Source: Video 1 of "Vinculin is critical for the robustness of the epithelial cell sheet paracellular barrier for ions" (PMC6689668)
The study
The authors work with confluent sheets of Eph4 cells, a mouse mammary epithelial line. They knock out vinculin, an adaptor protein of the adherens junction, and compare the knockout with wild-type cells to ask what vinculin does for tight junctions and the barrier between neighbouring cells.

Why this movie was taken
It is the wild-type half of a live-imaging pair; the other movie shows vinculin knockout cells. Wild-type Eph4 cells, untreated, stably express Venus-tagged occludin, which marks tight junctions (shown in white on black). Single panel. Spinning-disk super-resolution microscopy at 37 °C; each frame is a maximum-intensity projection of 8 to 12 planes 1.0 µm apart. 24 frames, one every 30 min; the printed clock (hours:minutes) runs from 00:00 to 11:30. Scale bar 10 µm.

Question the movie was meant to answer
How do the pattern of the tight junctions, the cell shapes and the positions of the cell vertices behave over time in a confluent wild-type sheet, as a reference for the knockout?

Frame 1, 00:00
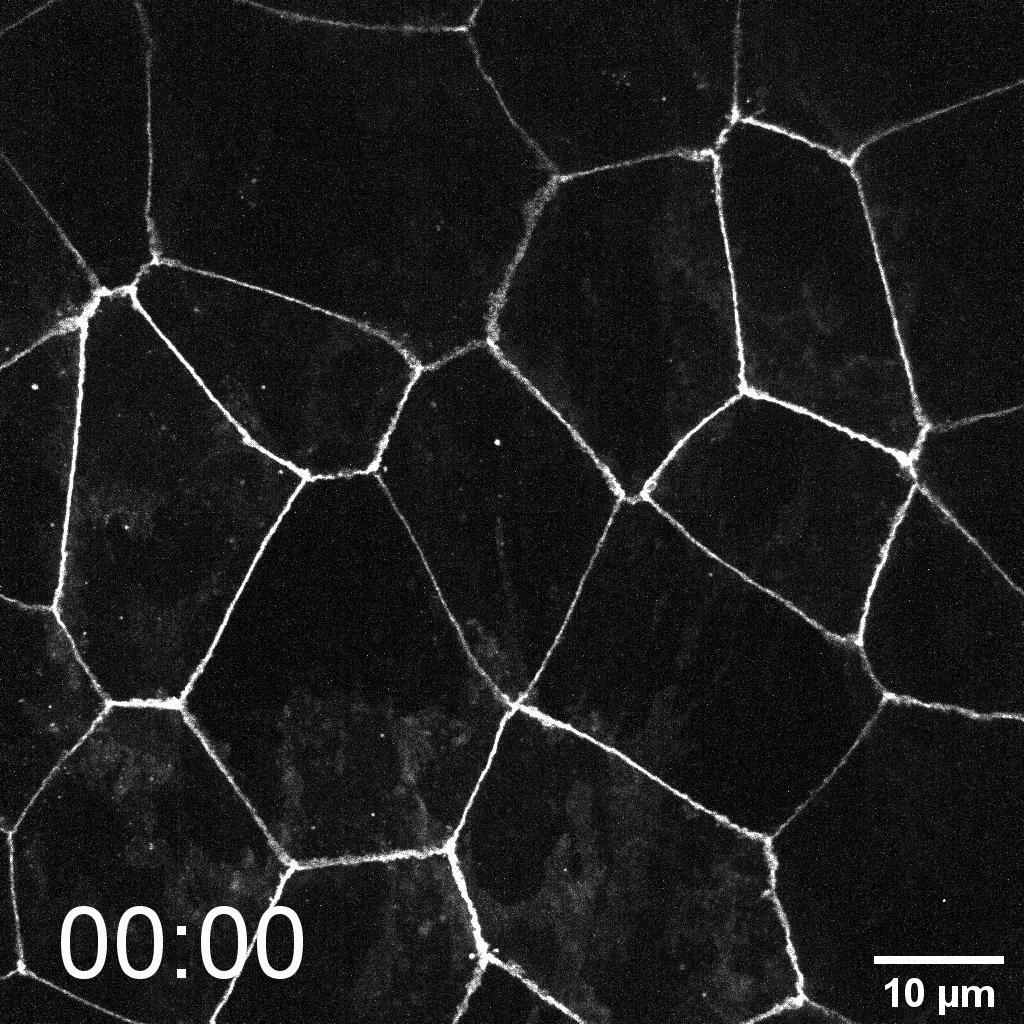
These Eph4 cells form a closed epithelial sheet, each sealed to its neighbours by a belt of tight junctions near the apex. Occludin sits in that belt with claudins, which form the paracellular barrier, and ZO scaffold proteins link the belt to cortical actin. Just below, E-cadherin and the catenins couple the actomyosin of neighbouring cells. In other work, tension on α-catenin exposes a site that recruits vinculin, reinforcing the actin link. Vertices, where three or more cells meet, concentrate this pull and are likely weak points of the seal. The movie asks how steady junctions and vertices remain when vinculin is present.

At the start the sheet looks sealed: Venus-occludin runs as an unbroken line around each fully visible cell, through the vertices, with no gaps at this resolution. Most borders are nearly straight, as expected if they are under tension, though one frame cannot measure force. Occludin level differs from border to border, probably partly because neighbours express different amounts of the reporter; a few wider, fuzzy stretches may be junctions sloping in depth, flattened by the projection. Most vertices join three cells, but several pairs are separated by only a very short border and one spot looks nearly fourfold. These are the places where neighbour exchange could occur. Scattered intracellular puncta may be occludin in vesicles.

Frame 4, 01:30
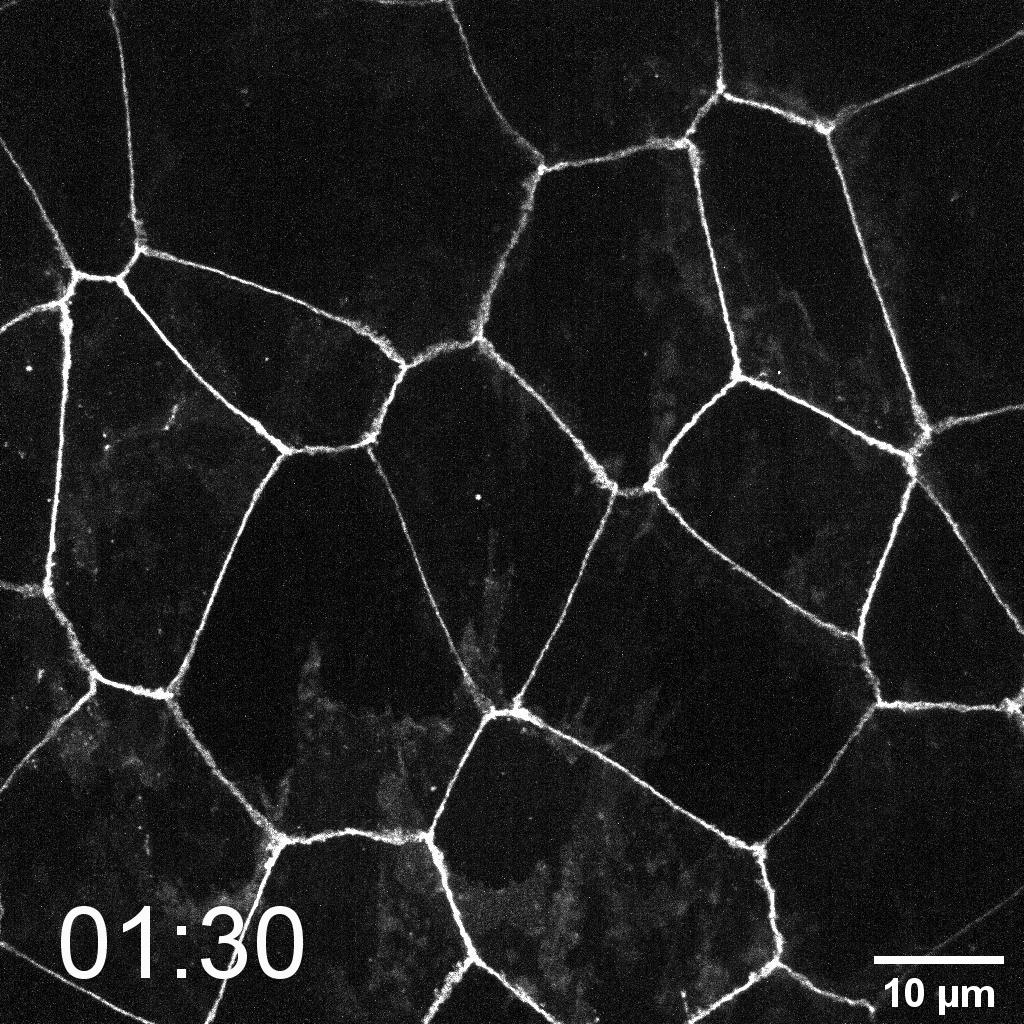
The sheet stays sealed while its junctions slowly remodel. The nearly fourfold contact noted at the start opens step by step into two three-cell vertices, with the cells above and below now sharing a border about 2 µm long. Venus-occludin stays continuous across it, so the tight-junction belt lengthens here without a visible break. This could be the end of a neighbour exchange, but the earlier arrangement was not recorded. Other short borders lengthen or shorten by about 1–2 µm, and no existing neighbours clearly separate. Vertices on the left and at the top shift about 1.5–3 µm, leftward and upward, while those near the right edge stay almost still, so cells deform and do not simply drift together. The tall cell at upper right shows it most: its right-hand border gains about 3 µm as its upper end moves and its lower end stays put.

Faint, fingered sheets lie inside some dim cells, extending past the apical outlines. They are probably basal protrusions of brighter neighbours crawling underneath, like the cryptic lamellipodia of MDCK sheets (PMC8784505); their near-absence at 00:30, across many cells, more likely reflects focus than retraction.

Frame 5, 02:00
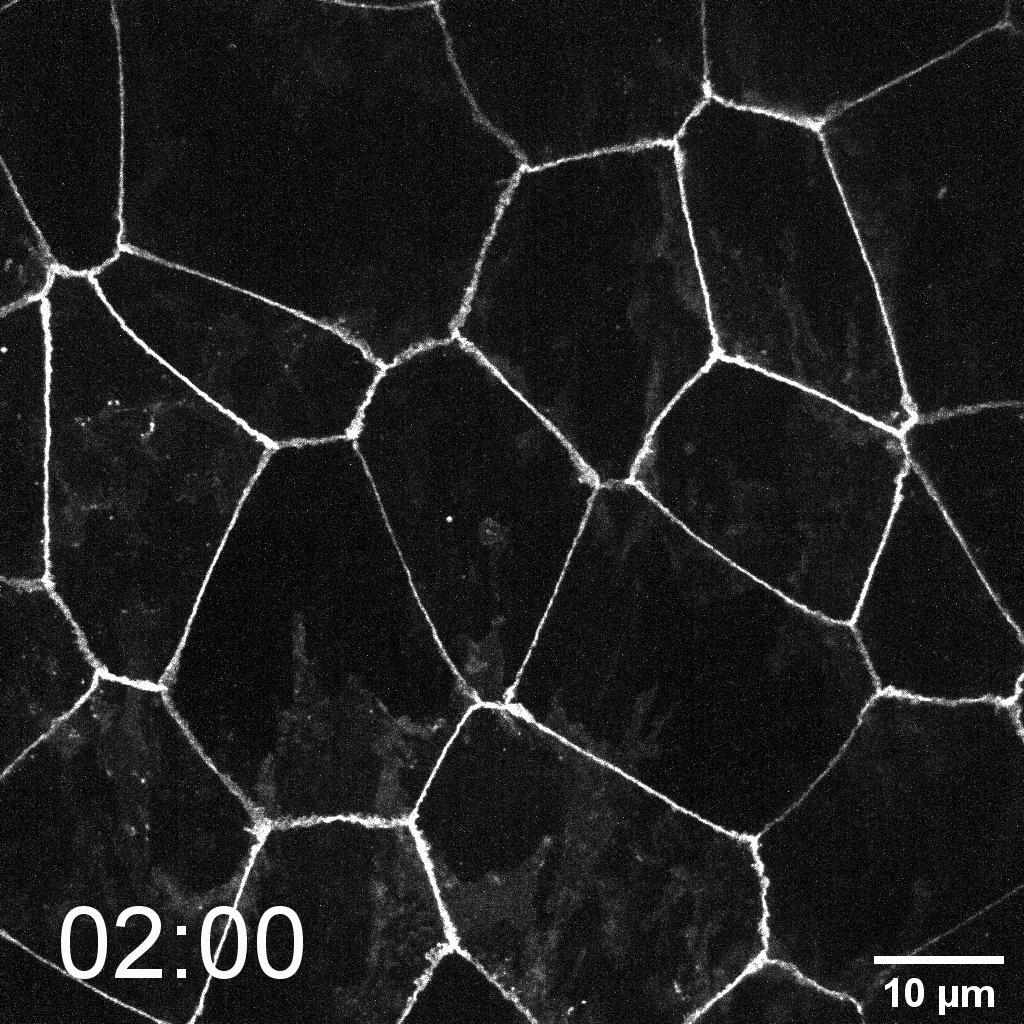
The sheet keeps its neighbours and its seal while it shears slowly. Most vertices shift about 1–2 µm in a shared direction, but not by the same amount: those around the small cell at upper left move about 1.5 µm or more, while the left-hand ones lower down barely move. Part of this could be stage drift, but the differences mean cells really deform, probably from uneven pull or crawling across the sheet.

Short borders absorb part of the strain. The border from the resolved fourfold contact holds and perhaps lengthens slightly, while one near the right edge shortens by about a micrometre without exchanging neighbours. One long border of the upper-left cell now bows near its moving vertex, suggesting locally unbalanced tension or pressure. Venus-occludin stays continuous throughout, so the belt adjusts without visible breaks.

The fingered sheets persist in the same cells with altered outlines, which fits living basal protrusions. Bright intracellular puncta and short tubules also rearrange, probably occludin in endosomes.

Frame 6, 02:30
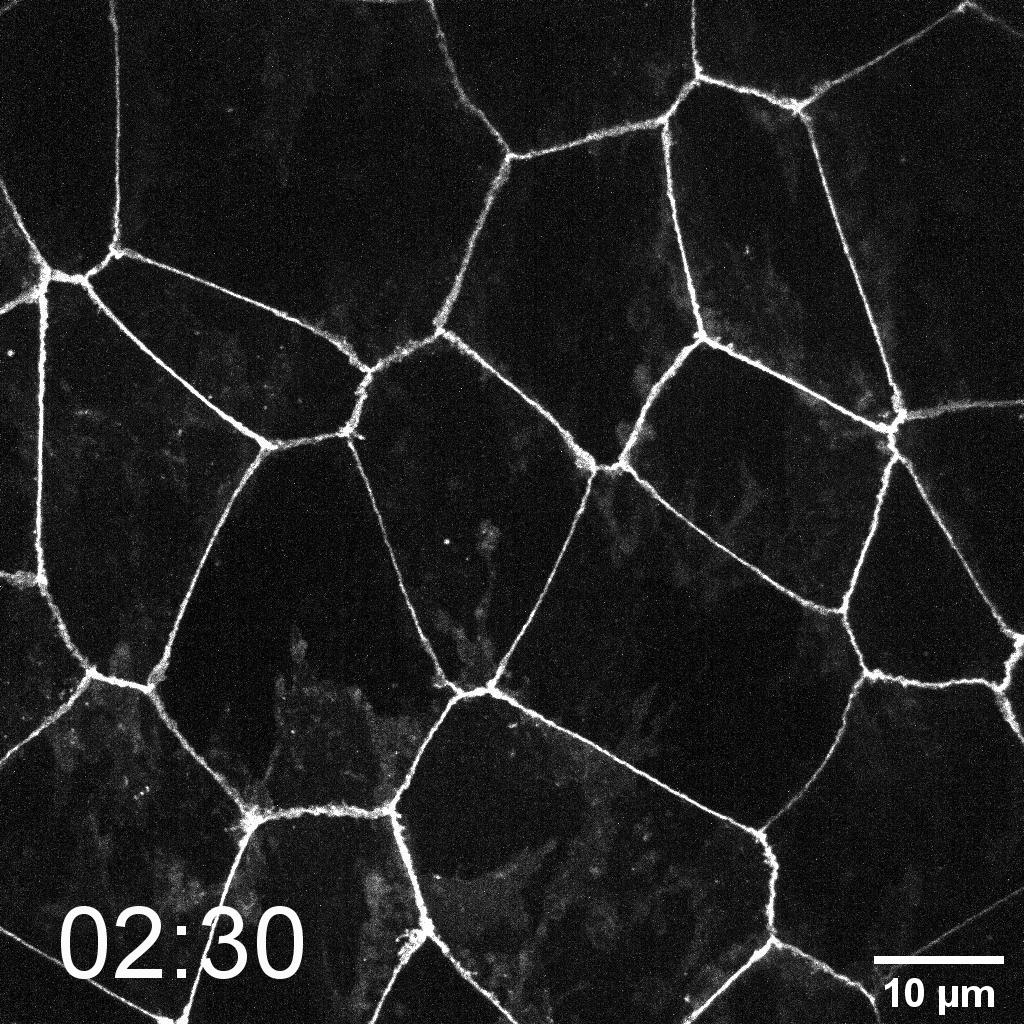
The sheet deforms more strongly but keeps its neighbours and its seal. Vertices along the upper right and lower middle travel about 2 µm or more, those at the left less than 1 µm, and one at lower right moves slightly the opposite way. Uniform stage drift cannot produce that, so cells are being stretched and sheared, probably by uneven contraction or basal crawling.

The cells accommodate this by changing border lengths: the long border leading to that lower-right vertex stretches by about 2 µm, while two sides of the cell at bottom centre shorten by roughly 0.5–1 µm. The border above the lower-right vertex bows more, suggesting a local imbalance of tension or pressure. Short borders barely change and none collapses. Venus-occludin remains continuous, even where the belt lengthens.

In the dim cell at lower left, the fingered sheet loses its right-hand arm and fills in more broadly while the apical outline changes little, strengthening the case for a neighbour's basal protrusion.

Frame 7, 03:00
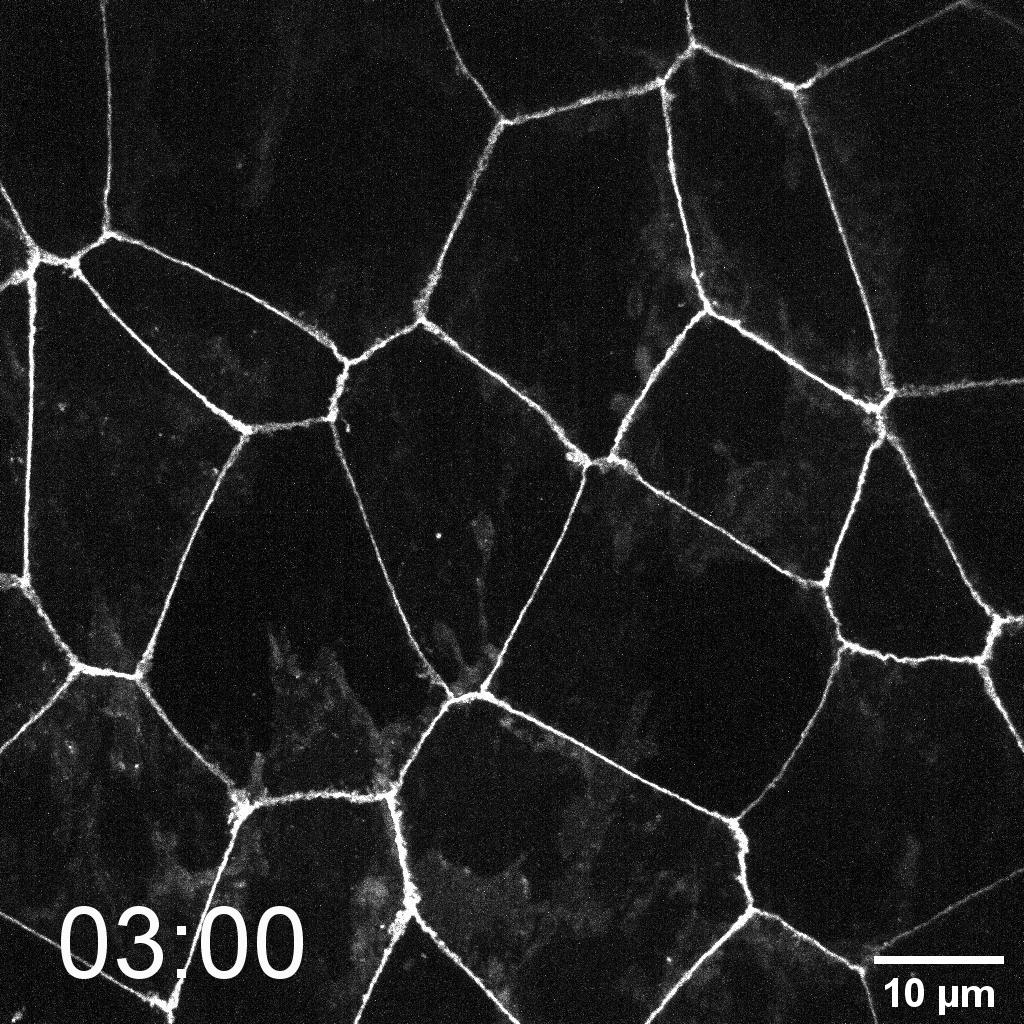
The sheet's deformation partly reverses this half hour, so the strain fluctuates rather than building in one direction. The long border that stretched toward the lower-right vertex now shortens again by about 2 µm. Vertices on the right and at the top travel some 2–3 µm up and to the left, while those at the centre move less than 1 µm, so this is shear and not stage drift alone.

The four-sided cell right of centre records it: its lower-left side and the side facing it each shorten by about 1–1.5 µm, while its upper-left side lengthens by about 2 µm. Uneven contraction or crawling by cells to the right could produce this.

The shortest borders barely change and no neighbours exchange. Venus-occludin stays continuous as borders shorten or lengthen, so the belt probably adjusts its membrane and cytoskeletal links as it deforms.

Beneath the lower-left cell, the broad sheet reshapes into separate fingers, consistent with an active basal protrusion.

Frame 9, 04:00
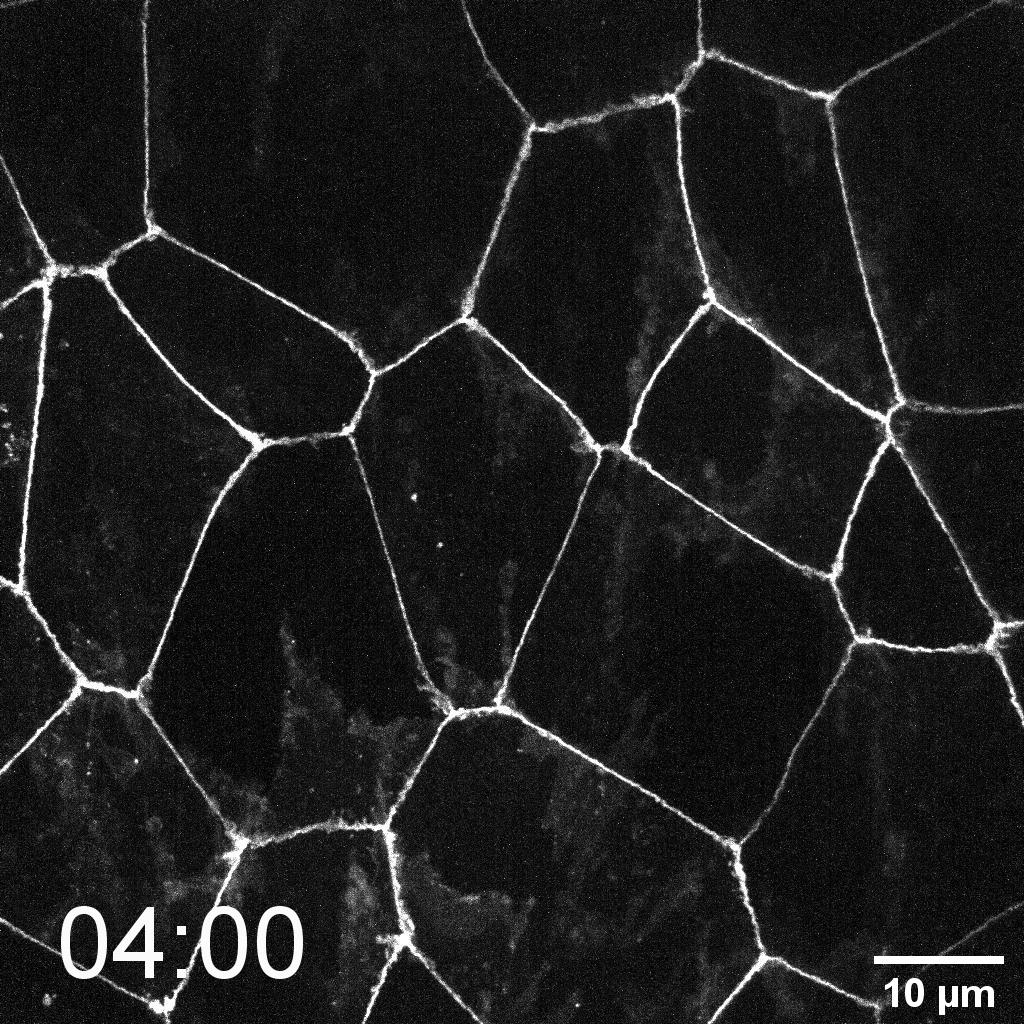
The sheet stretches between its middle and its lower edge, yet keeps its neighbours and its seal. The lowest vertices descend about 2–4 µm while those near the centre rise by almost 1 µm, a difference stage drift cannot produce. Cells below the midline therefore elongate: the right-hand border of the large central-right cell gains about 2.5 µm, mostly in the second half hour. The short border below it gains nearly 2 µm and straightens, suggesting slack is taken up under load.

Higher up, one vertex left of centre moves about 3.5 µm rightward, lengthening one border by about 2 µm and steadily shortening another by over 2.5 µm. Several short borders lengthen by about 1 µm; the shortest barely change. Venus-occludin remains continuous, so belt length adjusts in both directions without a visible break.

Beneath the lower-left cell, the protrusion loses its right-hand finger and fills out sideways, leaving one narrow spike. Such basal crawling could contribute to the strain, but its traction is unmeasured.

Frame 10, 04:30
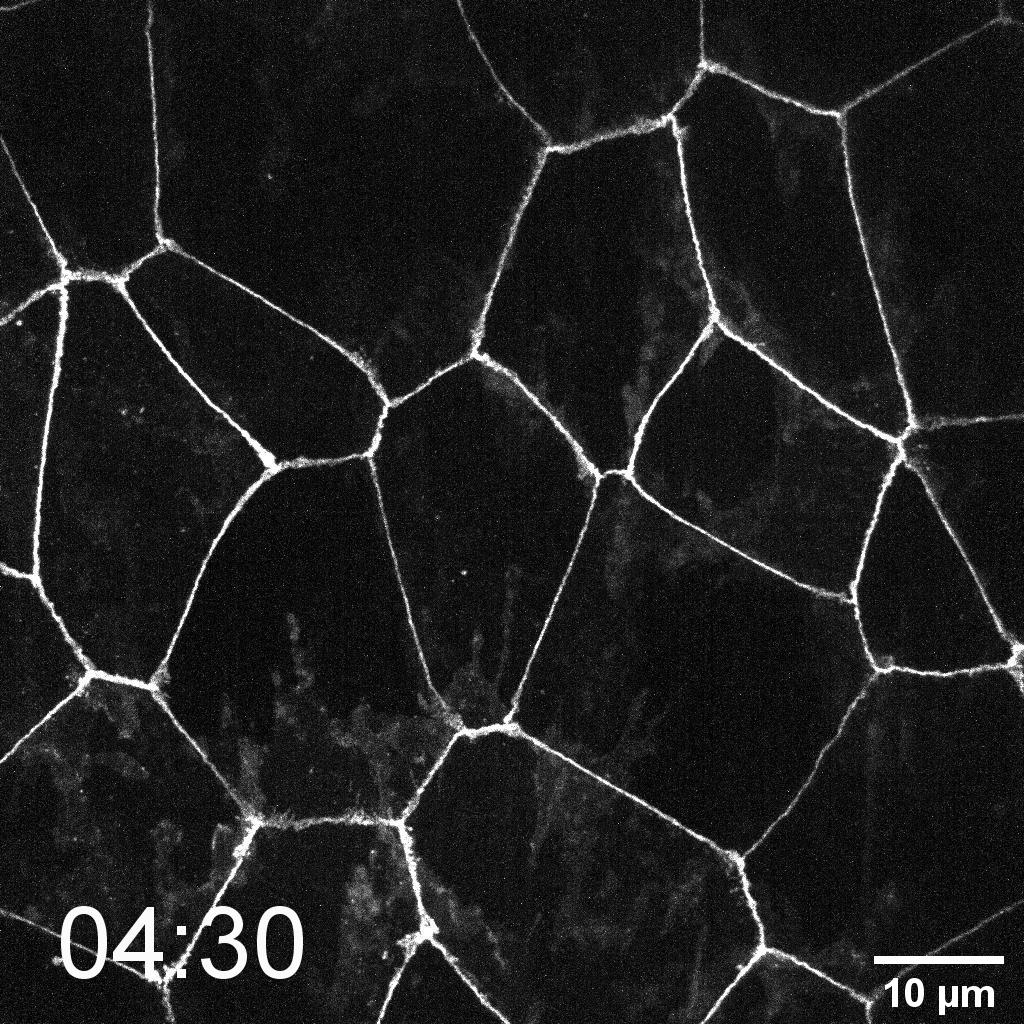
The stretch seen over the previous hour now largely reverses: cells in the lower part of the field are compressed along the axis that had just lengthened. Most upper and central vertices move about 1–2.5 µm downward, while several lower ones rise by about 0.5–2 µm. These opposing movements rule out simple stage drift and point to strain that fluctuates again, probably from changing contraction or crawling. The nine cells wholly in view also lose about 4% of their combined apical area, so this is partly net shrinkage and not only a change of shape.

The borders share the shortening unevenly. The upper-left and lower-right sides of the dim lower-left cell each lose roughly 1.7 µm, its upper-right side less than 1 µm, and the short border that had straightened lower right gives back about 1.5 µm. The four-sided cell's lower-left border instead lengthens by about 1 µm and bows into the cell below, suggesting a local pressure or tension imbalance. No neighbours exchange, and Venus-occludin remains continuous.

Beneath the dim lower-left cell, the front of the broad protrusion thins into a long, patchy finger, consistent with continued basal remodelling.

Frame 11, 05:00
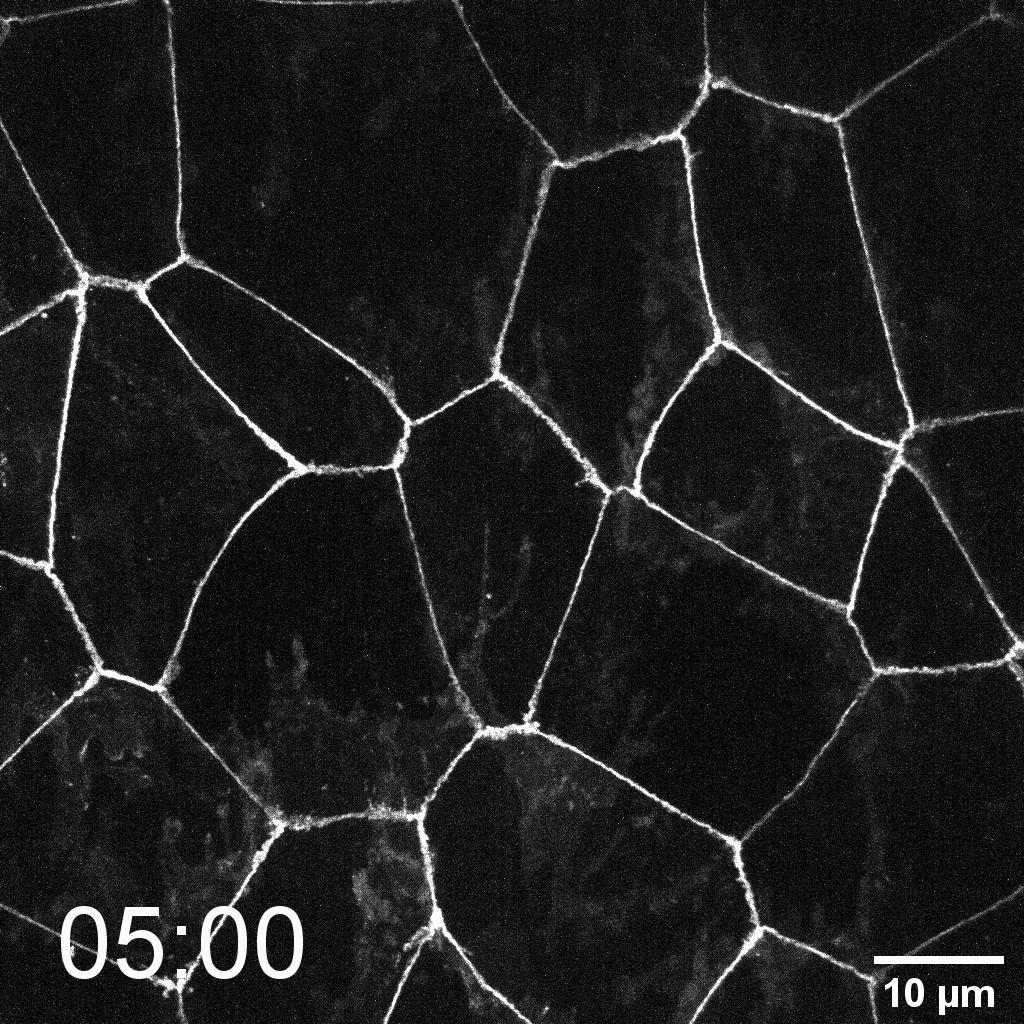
The sheet stays compressed along the axis that shortened last interval, and now also narrows between its centre and right side. Left and central vertices move about 1–2 µm rightward while those near the right edge barely shift sideways, so cells between are squeezed, probably by continuing uneven contraction or crawling. Upper vertices also descend as the lower-right ones rise, and the nine cells wholly in view lose a further 5% of their combined apical area. The large central-right cell shows it: its lower border loses about 2 µm and its left and right sides about 1 µm each.

Borders respond differently. The four-sided cell's lower-left border shortens by about 1 µm and straightens, so its earlier bow was a transient imbalance. The dim lower-left cell bulges further into its left neighbour as that border lengthens by nearly 1 µm, suggesting higher pressure in the dim cell or a softer border.

The short border left of the four-sided cell persists near 2 µm, but the contact at that cell's right corner, shared with the cell to its right, is down to about 1 µm. No neighbours exchange yet. Venus-occludin remains continuous through curved and shortened borders. In the dim cell, the basal fingers thin and split again.

